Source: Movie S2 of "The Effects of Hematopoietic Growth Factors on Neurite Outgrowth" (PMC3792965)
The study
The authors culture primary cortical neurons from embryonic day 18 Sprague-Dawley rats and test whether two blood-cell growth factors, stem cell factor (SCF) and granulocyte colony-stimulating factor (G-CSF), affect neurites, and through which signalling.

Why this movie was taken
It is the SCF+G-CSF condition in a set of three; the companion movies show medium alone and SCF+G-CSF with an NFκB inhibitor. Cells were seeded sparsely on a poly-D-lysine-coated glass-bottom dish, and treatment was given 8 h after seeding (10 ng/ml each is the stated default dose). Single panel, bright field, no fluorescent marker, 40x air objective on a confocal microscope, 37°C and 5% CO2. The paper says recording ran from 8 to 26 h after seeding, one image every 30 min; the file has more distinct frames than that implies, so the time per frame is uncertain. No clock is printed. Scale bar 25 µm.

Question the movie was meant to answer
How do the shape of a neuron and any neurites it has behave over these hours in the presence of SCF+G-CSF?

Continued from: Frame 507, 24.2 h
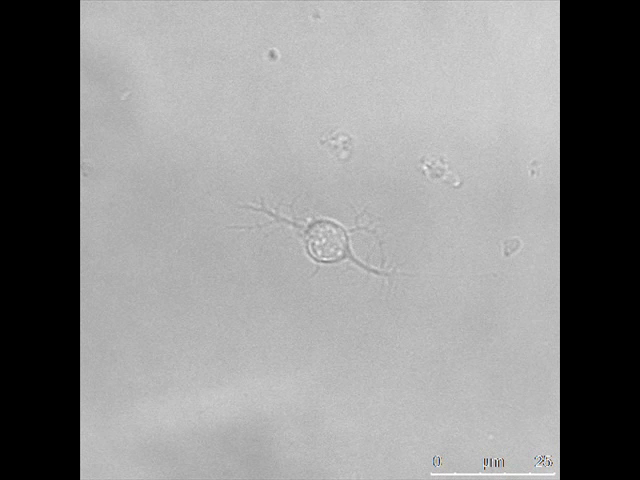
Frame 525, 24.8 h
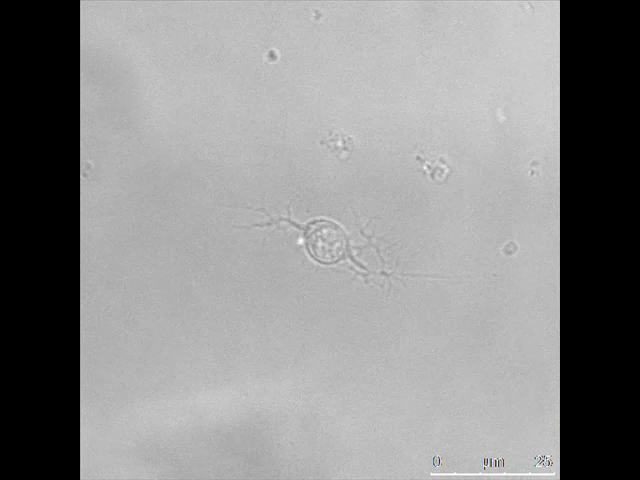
The neuron keeps its two opposed neurites but remodels both, so the consolidation inferred at 24.2 h was only partial. At 24.3 h the soma stretches along the neurite axis, as if pulled between anchored ends. The opposite process loses its straight shaft and splays into branches. By 24.8 h the soma is round again, and this process has a firm base that forks only about 5 µm out, with thin ends at roughly 14-17 µm. Its distal microtubule support was probably unstable.

The leading neurite thins at 24.3 h, then regains a thick base of about 5 µm. Focus is steady across these steps, so the thinning is more likely real. Filopodia radiate from a node farther out, and the line beyond it becomes more distinct to about 20 µm without clearly lengthening, so the existing extension may be gaining cytoskeleton. The wavy, twig-bearing line still joins that node, resembling a lamella margin or a looping branch.

The bright body enlarges, then moves nearly 5 µm down the soma flank, which weakens the reabsorption reading. No axon is established.

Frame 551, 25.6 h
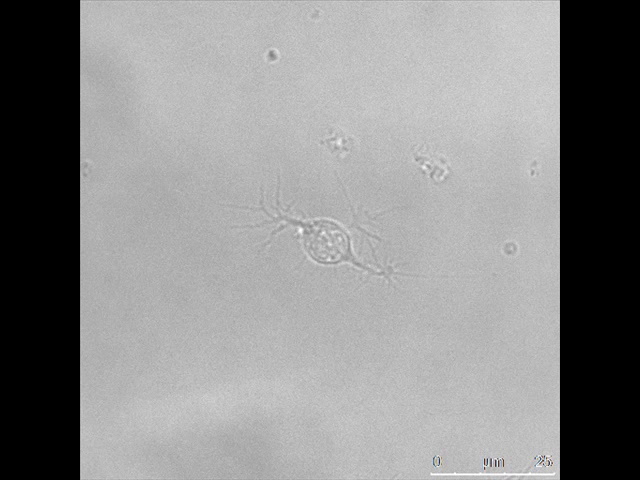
The neuron shifts into a burst of branching while holding its two opposed neurites, so it explores more directions without lengthening its main axis. In one step at 25.3 h, the opposite process fans out beyond its firm base. Two new branches rise about 6-8 µm on one side and another leaves the other side, while its older ends stay about 15-17 µm out. Renewed actin assembly along the distal process would explain this better than tip growth. Dark granules gather at its base, possibly organelles moving in.

The leading neurite straightens into a narrow shaft of about 8 µm ending in a star-shaped node, probably a small growth cone; the line beyond is fainter but not clearly shorter. The soma stretches along this axis, consistent with tension between anchored neurites.

At the shoulder, the wavy line largely gives way to branches radiating up to 11 µm, probably a third protrusive site formed as the lamella remodels. The near-identical frames afterward leave its durability untested. Still multipolar, the neuron has no evident axon.

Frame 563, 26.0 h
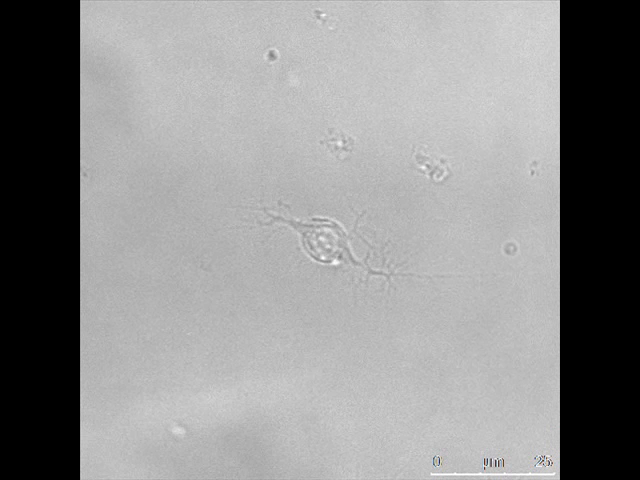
The neuron prunes its burst of branches back to the two opposed neurites, so the 25.6 h exploration was short-lived. In one step at 25.7 h, the opposite process loses its tall side branches, keeping a tapered trunk of about 7 µm with short twigs and faint ends about 14-15 µm out. The shoulder branches also shorten. Actin disassembly in branches without microtubules probably explains both, though focus may hide fine tips.

The leading neurite's shaft bends, and its node, still about 9 µm out, bears more filopodia, as an active growth cone would. The line beyond is traceable to roughly 30 µm, as at 24.2 h, so this is not clear elongation. A second edge arches over the soma between the neurite bases, probably a membrane veil.

A bright body now lies on the opposite soma flank, about 10 µm away; if it is the same one, it is not a fixed neurite-base swelling.

The recording ends with a polarised but axonless neuron; attributing this to SCF+G-CSF requires the control.

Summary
A freshly dissociated cortical neuron rebuilds its shape by testing many sites with actin-driven protrusions and keeping a few. In other cultures, microtubule entry consolidates the survivors as minor neurites (PMC11391768), one of which later becomes the axon; here both cytoskeletal systems are inferred from shape.

This neuron began as a round soma about 9 µm across, without neurites (8.0 h). Until about 16 h it sent out and lost hair-thin processes around its margin, probably filopodia and folds of a thin lamella. At 16.6 h two nearly opposite candidate neurites were visible. From 17 to 21 h the leading one seemed to fade and return, but its visibility followed focus, so it probably persisted; the soma meanwhile tapered, rounded and carried membrane veils. From 21.4 h both neurites were visible in successive distinct exposures, with shafts of nearly constant length. Branches flared at 25.3 h and were pruned by 25.7 h, at steady focus. At 26.0 h the neuron was bipolar, anchored and without an identifiable axon.

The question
This movie answers the question partly. In SCF+G-CSF, this neuron changed from a round cell with transient processes (8.0-16.2 h) to one with two opposed, branched neurites (21.4-26.0 h). The soma stayed in place and changed shape reversibly. The leading neurite kept a shaft of about 8-10 µm, ending in a probable growth cone, with a hair-thin line to roughly 30 µm; the opposite one reached about 14-17 µm. The apparent setbacks at 17.6 and 20.9 h are not secure retractions. The absence of an axon is unsurprising, as cultured hippocampal neurons usually select one at 1.5-3 days (PMC6491837).

The distinct exposures are about half an hour apart, as the paper states, each repeated for about 15 frames, so faster events are unseen. Earlier focus may have hidden thin processes, so neurites could have begun before 16.6 h. The companion neuron in medium alone already had short processes at the start and also built and remodelled branched neurites; the one with the NFκB inhibitor stayed round, with short, changing processes. With one cell per condition, starting from different states, SCF+G-CSF cannot be shown to have caused or accelerated growth here.

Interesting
First, the leading neurite's appearance followed a particle lying far from the cell: bright at 16.6-17.3 and 20.5 h, nearly invisible near the change of contrast (18.2, 20.9 h), dark afterward. Persistence out of focus therefore explains the apparent losses better than repeated retraction and regrowth. Confidence is moderate to high for the focus effect, moderate for continuous persistence. Labelled microtubules, F-actin and membrane, imaged in focal stacks, would test this.

Second, from 20.5 h the leading branch point stayed about 8-10 µm from the soma while its filopodia changed, and at 23.8 h the opposite shaft thickened without lengthening at nearly steady focus. An anchored growth cone and conversion of existing membrane into shafts may dominate over tip extension at this stage. Confidence is moderate for the stable length, low for the mechanism. Faster membrane and actin imaging, with mild myosin II inhibition, would test it.

Third, a bright body touched the soma from 18.2 h and shifted along its surface, moving nearly 5 µm by 24.8 h, with one lying on the opposite flank by 26.0 h. It could be a bleb, or debris carried by cortical flow. Confidence is moderate that it was cell-bound, low on identity and continuity. A membrane dye and surface beads would help.

